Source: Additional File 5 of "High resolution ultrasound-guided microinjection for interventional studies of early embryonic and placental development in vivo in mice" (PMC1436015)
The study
The authors expose a short piece of uterus of anaesthetised pregnant CD-1 mice in a PBS-filled dish and use 40 MHz ultrasound to guide a glass pipette (outer tip diameter about 50–80 µm) into chosen regions of the early conceptus. They test targeting and embryo survival.

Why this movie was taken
It demonstrates one injection at embryonic day 7.5 (E7.5), aimed at the ectoplacental cone region, where the placenta will form. The injectate is 13.8 nL of 3 µm fluorescent beads, delivered at 23 nL/s. Single greyscale ultrasound panel: bright means echogenic, dark means echolucent; bead fluorescence is not imaged. The authors identify the cone region by an echogenic V-shaped border. A silicone stabilizer supports the uterus on the side opposite the injector. Individual structures are not labelled in the frames. 34 frames/s; printed frame counter 88 to 271; smallest scale divisions 100 µm, numbers in mm.

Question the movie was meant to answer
How do the pipette and the tissue move during the procedure, and is any change visible at the target?

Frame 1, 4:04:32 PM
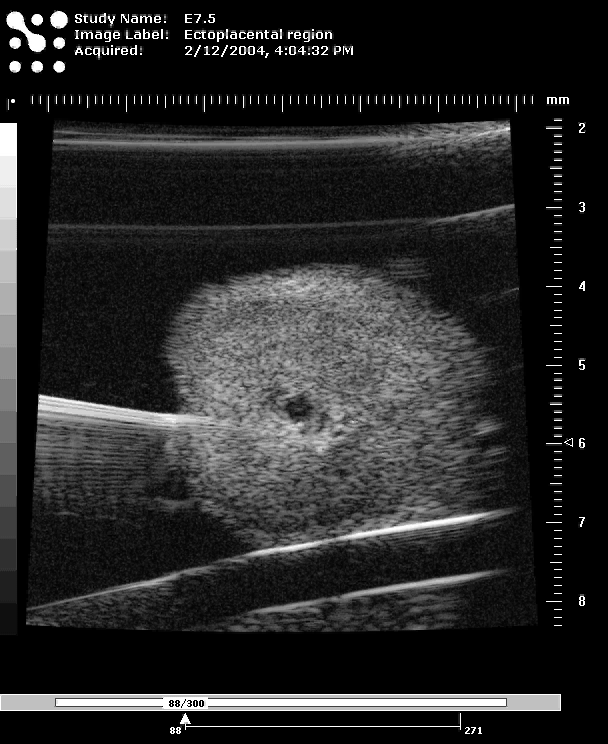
The system is an E7.5 mouse conceptus embedded in its mother's uterus. At this stage the embryo is gastrulating, and at its mesometrial pole the trophoblast of the ectoplacental cone invades the decidua, the swollen uterine stroma that feeds and anchors it. From other work, the cone contributes spongiotrophoblast and giant cells to the placenta, while chorion and allantois build the labyrinth. The experiment asks whether a pipette can cross muscle and decidua and leave beads in the cone. The beads are inert, so this tests delivery and mechanical tolerance rather than a signalling response.

The decidual swelling is now about 4 mm across and densely echogenic, as expected of packed cellular tissue. Near its centre lies an echolucent space roughly 0.3 mm wide, probably fluid in one of the conceptus cavities. The brighter tissue bordering it may be part of the V-shaped cone margin, though nothing is labelled. The pipette has reached the uterine wall, and a thin echo continues a few hundred micrometres inside, so the wall may already be pierced; the true tip is unclear. The wall is not deeply dented and the cavity looks open. The 13.8 nL dose would form a sphere about 0.3 mm wide, similar to that cavity, so swelling or displacement could be visible.

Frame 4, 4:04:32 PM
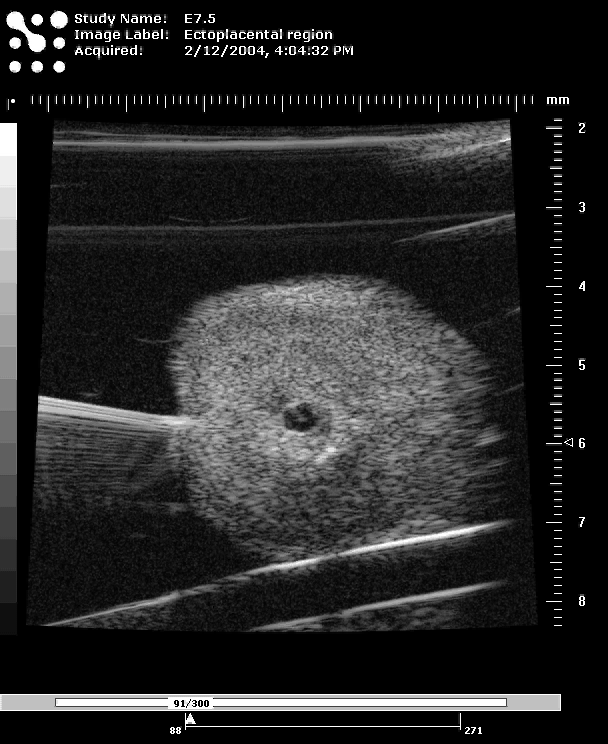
The mother is probably finishing a breath, and her movement carries the conceptus with it. In about 0.09 s by the frame counter, the decidua and its central cavity shift roughly 0.1 mm away from the transducer, along with the oblique interfaces beneath them, which move about 0.2 mm and are probably the floor that supports the uterus. A uterine smooth-muscle contraction would be slower and would squeeze the swelling rather than carry its support along. Dish or probe movement remains possible.

The pipette stays where it is, so the uterus is sliding relative to it. The thin echo inside the decidua has faded and the shaft now seems to end at the wall. Because the train of repeated echoes below the shaft has not shifted, the glass has not been drawn back; its inner part has probably left the image plane, so the earlier suggestion of piercing stands.

The cavity looks slightly wider and shows an echogenic core, perhaps part of the embryo or a membrane. Because these features emerge as the tissue moves, a shifted section through the conceptus explains them better than injected fluid. No bead delivery is evident.

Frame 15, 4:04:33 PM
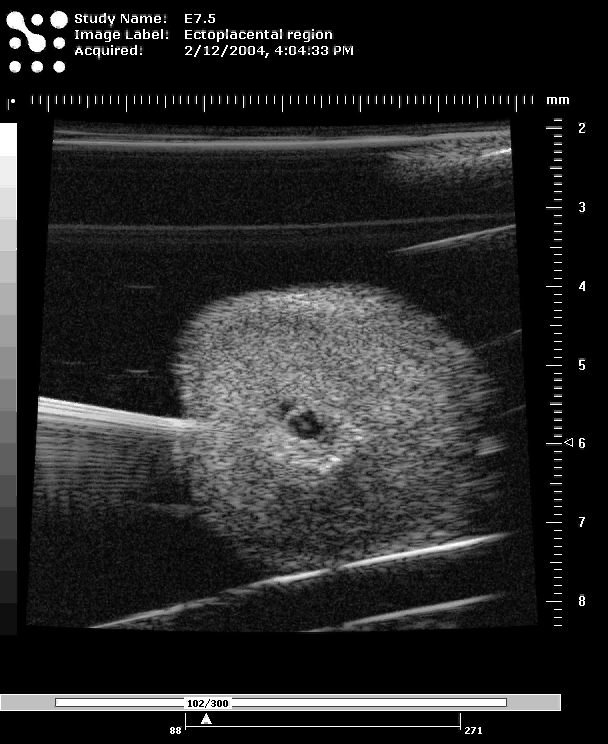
The mother's movement is running down: the conceptus drifts another 0.1 mm or so away from the transducer over about 0.3 s, quickly at first and then barely, and the support beneath travels slightly more, about 0.15 mm. That slowing fits the end of one breath stroke, still a guess without a recorded breathing trace. The decidua keeps its outline, so it is being carried rather than squeezed.

The shaft is still for most of this time. Only in the last tenth of a second does the wall at its entry begin to move inward, by about 0.05 mm, so the pipette may just be starting to push. Its bright end reaches about 0.1 mm farther, slightly past the wall, most of which must come from glass returning to the image plane.

The central space now looks like a dark ring around an echogenic core, with a small second lucency beside it, possibly another fluid pocket or a maternal blood space. The curved bright tissue beneath becomes more continuous, making it a better candidate for the cone's V-shaped border. These changes accompany the drift and lie ahead of the visible tip, so a shifting section remains likelier than injection.

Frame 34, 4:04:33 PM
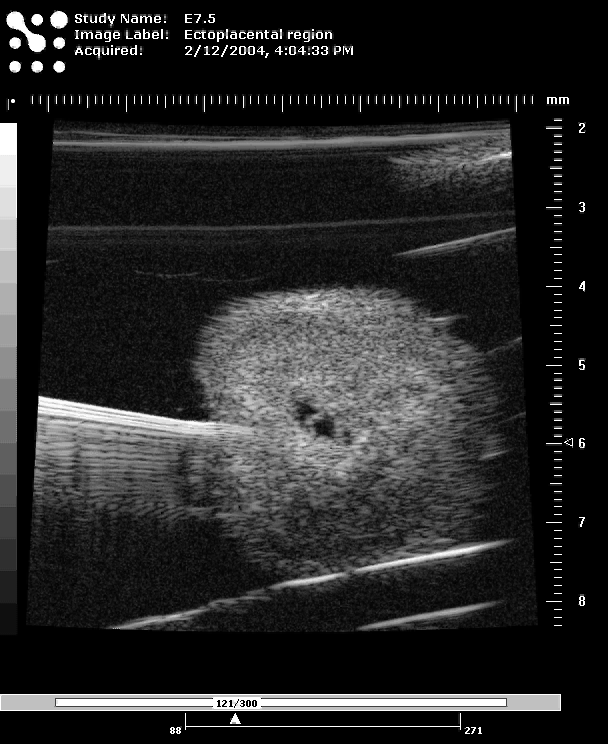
The decidua is being carried inward by the advancing pipette, partly moving with the glass and partly letting it slide deeper. Over about 0.56 s the shaft advances roughly 0.55 mm, judged from the repeated echoes trailing it. The uterine surface around its entry retreats about 0.27 mm and the cavity about 0.2 mm, while the far side moves less than 0.05 mm, so the swelling is compressed along the pipette's path, unlike the earlier carriage with the mother's movement. The remaining 0.3 mm or so of advance is glass passing through the wall.

The wall retreats steadily, at about 0.5 mm/s, without the sudden give expected when muscle is punctured. With the thin echo seen inside at the start, this suggests that the myometrium had already been pierced and that stroma gripping buried glass is being dragged along. The bright end also jumps about 0.4 mm in the last two frames, but the wall does not speed up or spring back with it, so that jump is probably glass entering the image plane; the true tip is still not located.

The smaller lucency has enlarged beside the main one, and the presumed cone border has faded. Compression or a changed section explains both better than injection, since no new echo cluster suggests bead release. The cavity remains open, so the conceptus has not visibly collapsed under this load.

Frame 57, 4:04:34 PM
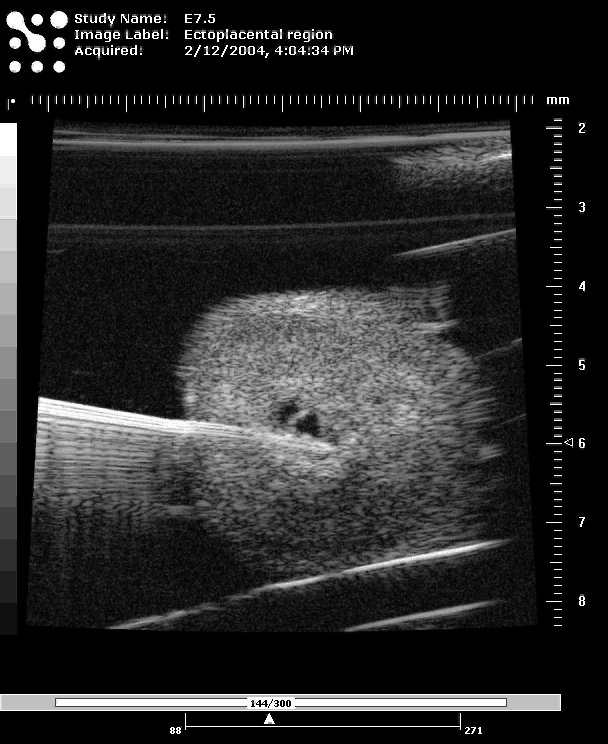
The decidua now holds the pipette deep within it, and as the shaft is drawn back about 0.45 mm over 0.2-0.25 s the tissue recoils with it. The entry wall follows by nearly 0.3 mm and the cavities by about 0.2 mm, while the far side moves less than 0.1 mm. The visible tip stays about 2 mm inside the wall throughout, so the stroma grips the glass and lets it slide only slightly. The wall ends close to where it stood before the push, so the pullback mainly relieves elastic compression. In the authors' clips of cavity injections, the pipette also overshoots and is drawn back before a hold.

Before this, the shaft advanced a last 0.2 mm or so and paused for about 0.3 s. The tip then flashed into view about 1.3 mm farther in, but it appeared and vanished between consecutive frames, so it had been hidden outside the image plane rather than driven through that distance.

The tip now rests in echogenic tissue just beyond and below the lucencies, plausibly the cone border. The main lucency looks slightly wider, perhaps from relaxed compression or a changed section. The bright tissue near the tip predates its appearance there, so bead delivery remains unproven. The cavities stay open.

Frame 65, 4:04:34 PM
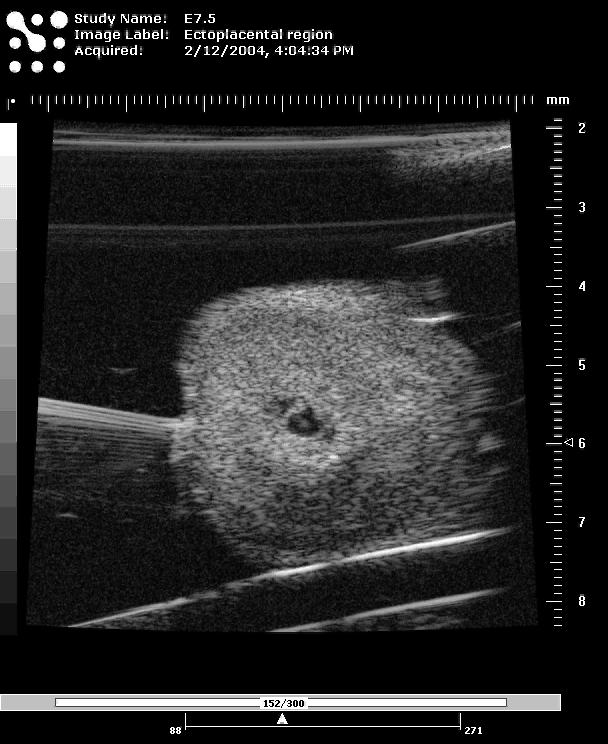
The mother's next breath is probably starting to lift the uterus, this time toward the transducer. Over about 0.24 s the support beneath rises roughly 0.15 mm and the upper decidual surface about 0.1 mm, mostly in the second half. The main lucency shifts only about 0.05 mm, either because the pipette still holds the surrounding tissue or because a different section is now in view.

The echo inside the decidua fades abruptly before most of that lift, while the outer shaft still reaches the wall and has not moved back; by the end the shaft itself has dimmed. The glass has therefore slipped out of plane rather than been withdrawn.

The main lucency again looks like a ring around an echogenic core, the smaller one is fainter, and the presumed cone border arcs beneath them. Since that ring appeared before the deeper push, it reflects the section better than damage or injectate. Injection needs about 0.6 s, so at most 5-6 nL could enter now; a small bright spot at the former tip position could be glass, tissue or beads.

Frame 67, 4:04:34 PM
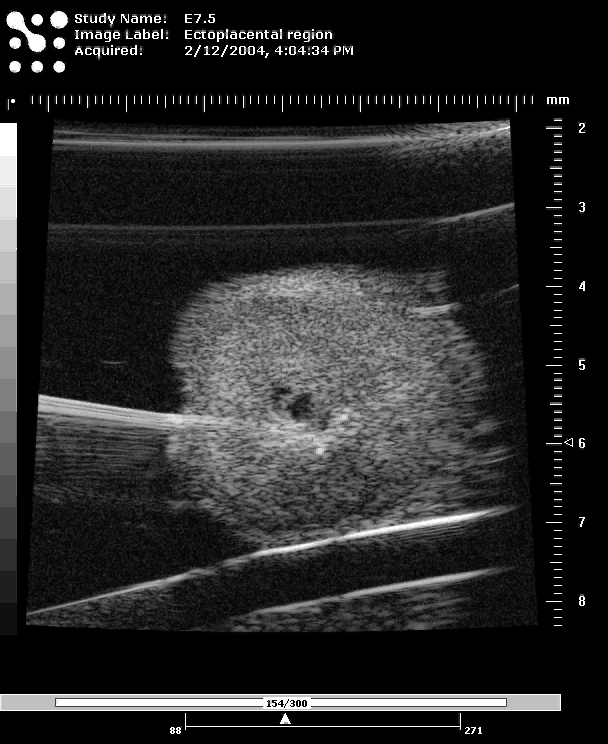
The mother's probable breath now lifts the uterus at its fastest: over about 0.06 s, mostly in the second half, the support beneath rises roughly 0.3 mm, and the decidual surface and lucencies about 0.2 mm. The conceptus lags its support by about a third. In the authors' E7.5 clip without a pipette, a similar lift raises the uterus as far as its support, so the buried glass is probably restraining the tissue here, although a tilting support could add to the lag. The outer shaft stays fixed, so the stroma around the embedded glass is probably being sheared sideways across it.

The pipette's echo reappears from the wall to just below the lucencies, supporting its loss as a slip out of plane rather than withdrawal. The main lucency loses its ring-and-core look and the smaller one sharpens, much as when the glass was last visible, so breathing is probably shifting the section back and forth.

Two bright points now bracket the target beyond the lucencies, perhaps the tip and cone border. At most about 1.4 nL could enter in this interval, and bead delivery remains unproven. The cavities stay open.

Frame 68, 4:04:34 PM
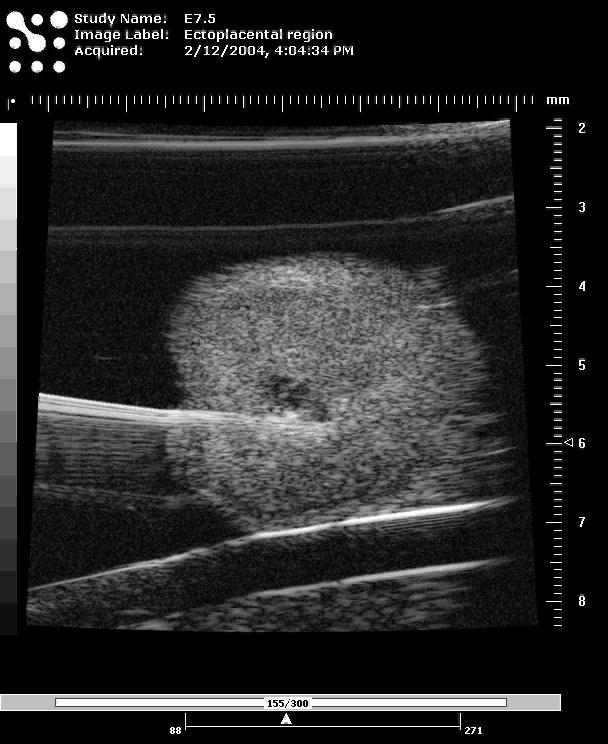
The mother's probable breath stroke is still lifting the uterus at close to full speed. In this single frame, about 0.03 s, the decidual surface and lucencies rise about 0.15 mm and the support beneath 0.15-0.2 mm. The support rises more on the pipette's side than on the far side, so its surface also tilts.

The outer shaft scarcely moves, while the glass inside the decidua rises only slightly, so stroma continues to slide or shear across it. Its echo brightens along the embedded length, suggesting that tissue motion has brought more of it into plane rather than that the pipette has advanced.

The bright point beyond the lucencies rises with the tissue and dims, so it is probably tissue, perhaps cone border, rather than the tip. The point below the glass no longer stands out, and a new bright patch borders the broken-looking lucency. At most about 0.7 nL could enter here; changing section or glass explains the patch as well as beads do, so delivery remains unproven.

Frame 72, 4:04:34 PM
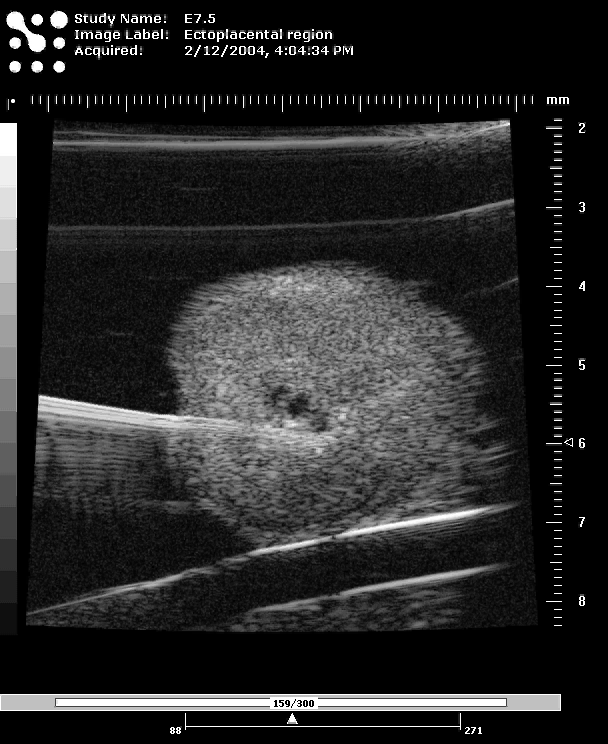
The mother's probable breath has reached its peak and turned over, so the uterus is now sinking away from the transducer. The support beneath rises another 0.1 mm, pauses for about one frame, then drops with increasing speed; over 0.12 s it ends about 0.2 mm lower on the pipette's side and 0.1 mm on the far side, undoing the earlier tilt. The decidual surface and lucencies finish about 0.13 mm lower. This quick reversal supports passive breathing motion over myometrial contraction, and a similar brief lift occurs in the authors' E7.5 clip without a pipette. The movie opened on a similar downstroke roughly 2 s ago, suggesting about 30 breaths per minute. Mice under light isoflurane have been measured near 260 per minute [PMC8493718], so breathing this slow would imply deep anaesthesia; the regimen used here is not given.

The embedded glass sinks with the stroma while the outer shaft hardly moves, so the decidua probably bends or pivots the buried part. Its echo was sharpest at the peak and is now fading. The bright patch beside the lucency weakens too, and the two bright points bracketing the target return, as on the upstroke. That reversibility favours changing section over beads. Up to 2.7 nL could have entered, but the lucencies show no clear swelling or collapse.

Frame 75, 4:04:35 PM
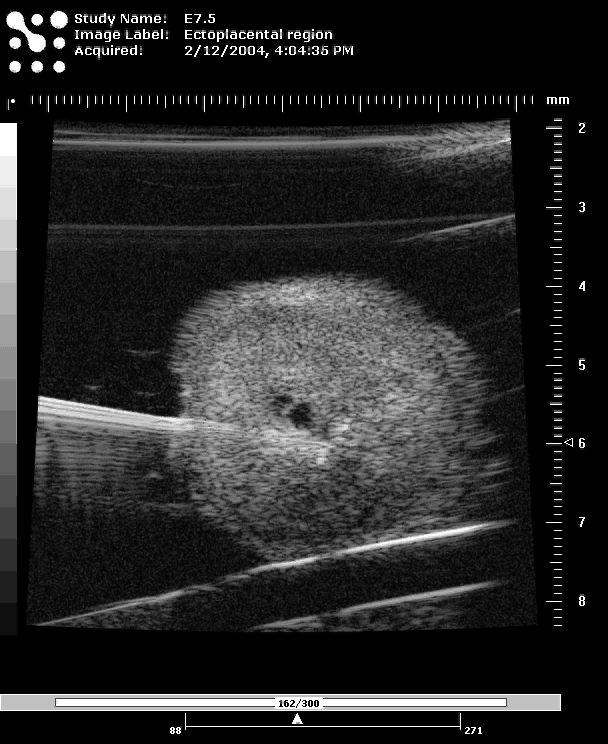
The mother's breath stroke is running out, and the uterus is settling back toward its resting position. Over about 0.09 s the support beneath sinks roughly 0.2 mm, about half of it in the first 0.03 s, then slows. That resembles the decelerating downstroke near the start, so passive respiratory motion remains the likeliest cause.

The decidual surface falls about 0.15 mm, but the lucencies and both bright points only 0.1-0.12 mm, while the outer shaft stays put. The buried glass is probably still holding the surrounding stroma back.

The main lucency becomes darker and more compact, and the bright tissue beneath it now runs to the lower point and up toward the other, outlining a plausible V-shaped cone border. The lower point brightens progressively; beads could contribute, but it has come and gone with breathing before, so changing section or glass explains it equally well. At most 2 nL could have entered, and neither clear swelling nor collapse is visible.

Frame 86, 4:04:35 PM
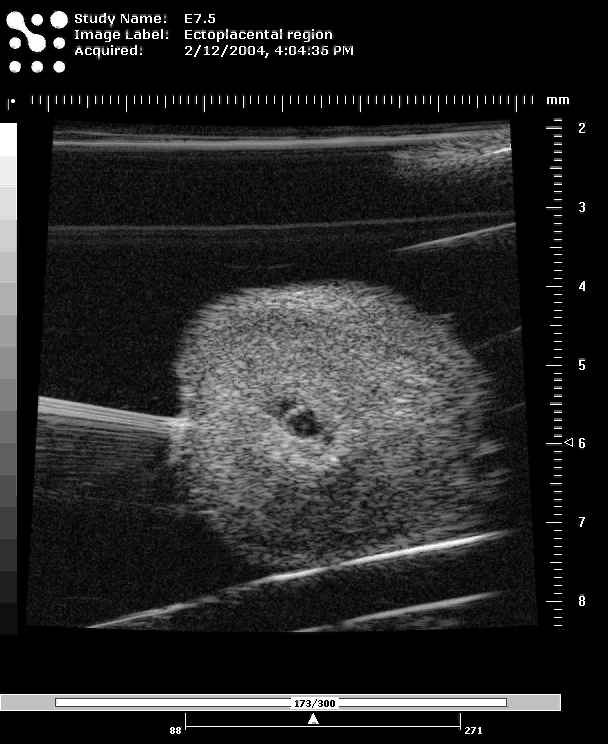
The mother's breath stroke is dying away, letting the uterus sink to near-rest. Over about 0.32 s the support beneath drops another 0.15 mm, mostly in the first 0.2 s, and the lucencies about 0.1 mm. This slow tail resembles the one near the movie's start, supporting passive exhalation.

The outer shaft stays in place but dims, while the glass echo inside the decidua weakens, flickering from one frame to the next as it goes. The shaft does not move back, so the settling tissue has probably bent the buried glass or carried it toward the edge of the image plane; this is not withdrawal.

As that echo is lost, the main lucency regains its ring around an echogenic core, and the presumed cone border forms a broader arc beneath it. The same look opened the movie, so this section of the conceptus appears largely preserved. The lower bright point fades, and another appears about 0.15 mm away relative to the lucency, weakening the case for a fixed bead deposit. Up to 7 nL could have entered, but I see no clear swelling or collapse.

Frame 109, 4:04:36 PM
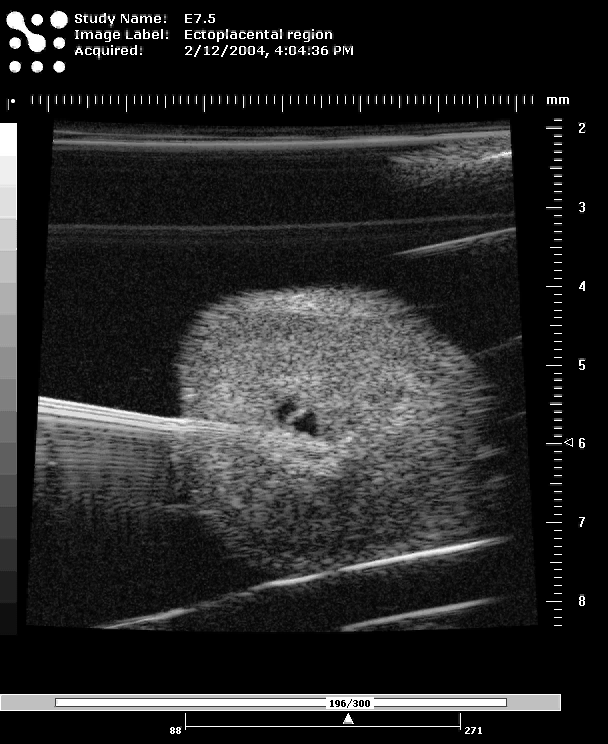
The mother is probably in the pause between breaths, leaving the uterus nearly at rest around the buried pipette. Over about 0.68 s the decidual surface and support sink less than 0.1 mm, ever more slowly, and the lucencies even less, consistent with slight tethering by the glass. The shaft does not move at all.

The conceptus appears in two forms that swap between consecutive frames through most of the later half. In one, glass runs from the wall toward the tissue below the lucencies, and a bright septum separates the main lucency from a sharp smaller one. In the other, the inner glass is gone and the main lucency often shows its ring and core. Still tissue cannot switch and return every 0.03 s, so the image plane itself is probably alternating between two neighbouring sections. Ring and septum are therefore two views of the same open spaces. In the authors' reference E7.5 clip the amnion divides the amniotic cavity from the exocoelom, which the allantois crosses beside the cone, so the septum could be amnion and the core allantois; neither is labelled here.

This interval alone could fit the full 13.8 nL, and my earlier per-interval limits together exceed it, so injection could also be finished. The presumed cone border forms a brighter band near the glass in the frames that include it, but without a distinct new deposit, swelling or collapse, delivery remains unproven.

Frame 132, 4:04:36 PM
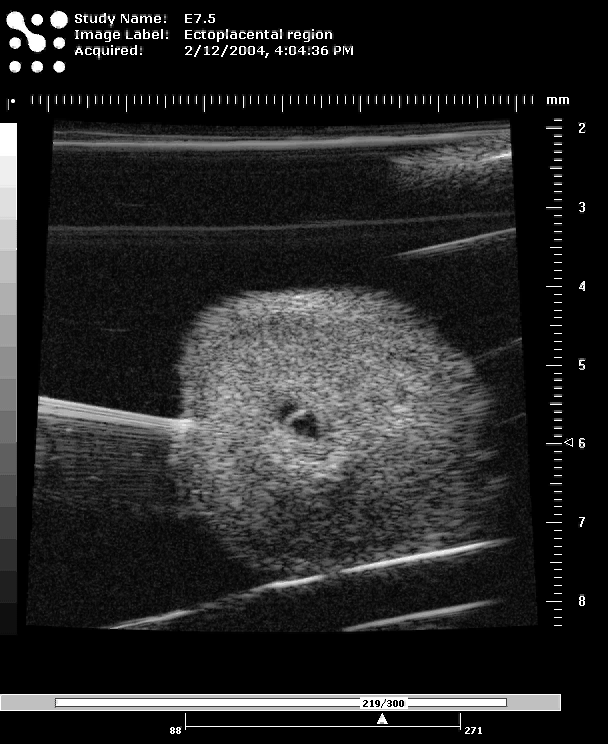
The decidua is holding almost still in the pause between breaths, with the pipette buried and motionless inside it. Early in this 0.68 s interval the buried glass shows repeatedly as a continuous line about 2 mm long, ending in the bright tissue just beneath the lucencies. This strengthens the case that the tip reached the presumed cone border. The line is absent from most intervening frames, and the last frame is one of those, with only the shaft outside the wall visible.

The uterus and support shift less than about 0.05 mm and the shaft does not retreat or drag stroma, so neither breathing nor withdrawal explains the flicker. Alternation of the image plane across the edge of the thin glass does, and the line's later weakening may be a very small change in their alignment.

The main lucency and cone border change in step with the glass: septum and bright band when it is in plane, a broader arc and sometimes an echogenic core when it is not. No discrete deposit appears in either view, so bead delivery is still unproven. The lucencies keep about the same dark area, which argues against gross collapse.

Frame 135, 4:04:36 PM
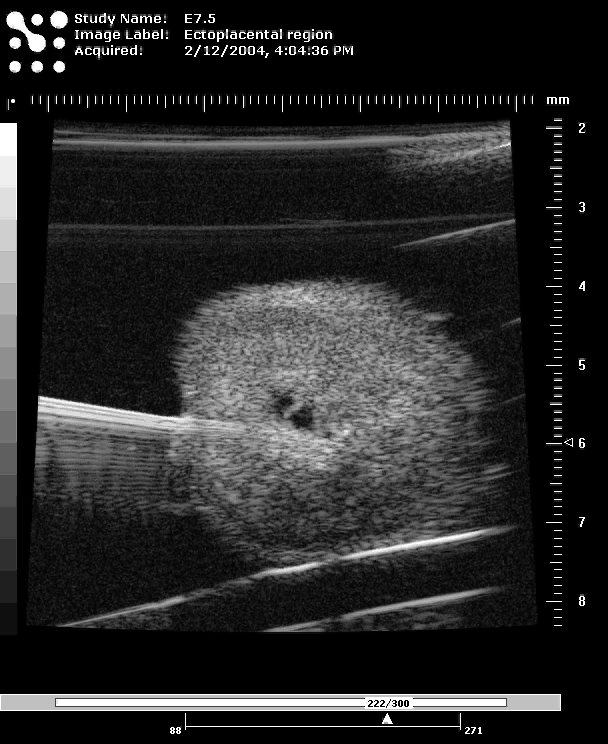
The mother's next breath is probably starting and again lifts the uterus toward the transducer. Over about 0.09 s the support beneath rises roughly 0.15 mm with increasing speed, and the upper decidual surface about 0.1 mm. This upstroke follows the previous one by about 2 s, which strengthens the case for regular passive breathing at about 30 breaths per minute over myometrial contraction.

The lucencies rise about 0.1 mm and drift slightly toward the pipette, while the outer shaft stays put; the embedded glass may be holding back the surrounding stroma relative to the support. Its echo is present inside the decidua, weak in the next frame, then present again, continuing the frame-by-frame alternation of section.

As before when the glass was visible, a bright septum divides the two lucencies and a bright point appears beyond them. That recurrence favours tissue or glass over a new bead deposit. The cavities remain open without clear swelling, so delivery is still unproven.

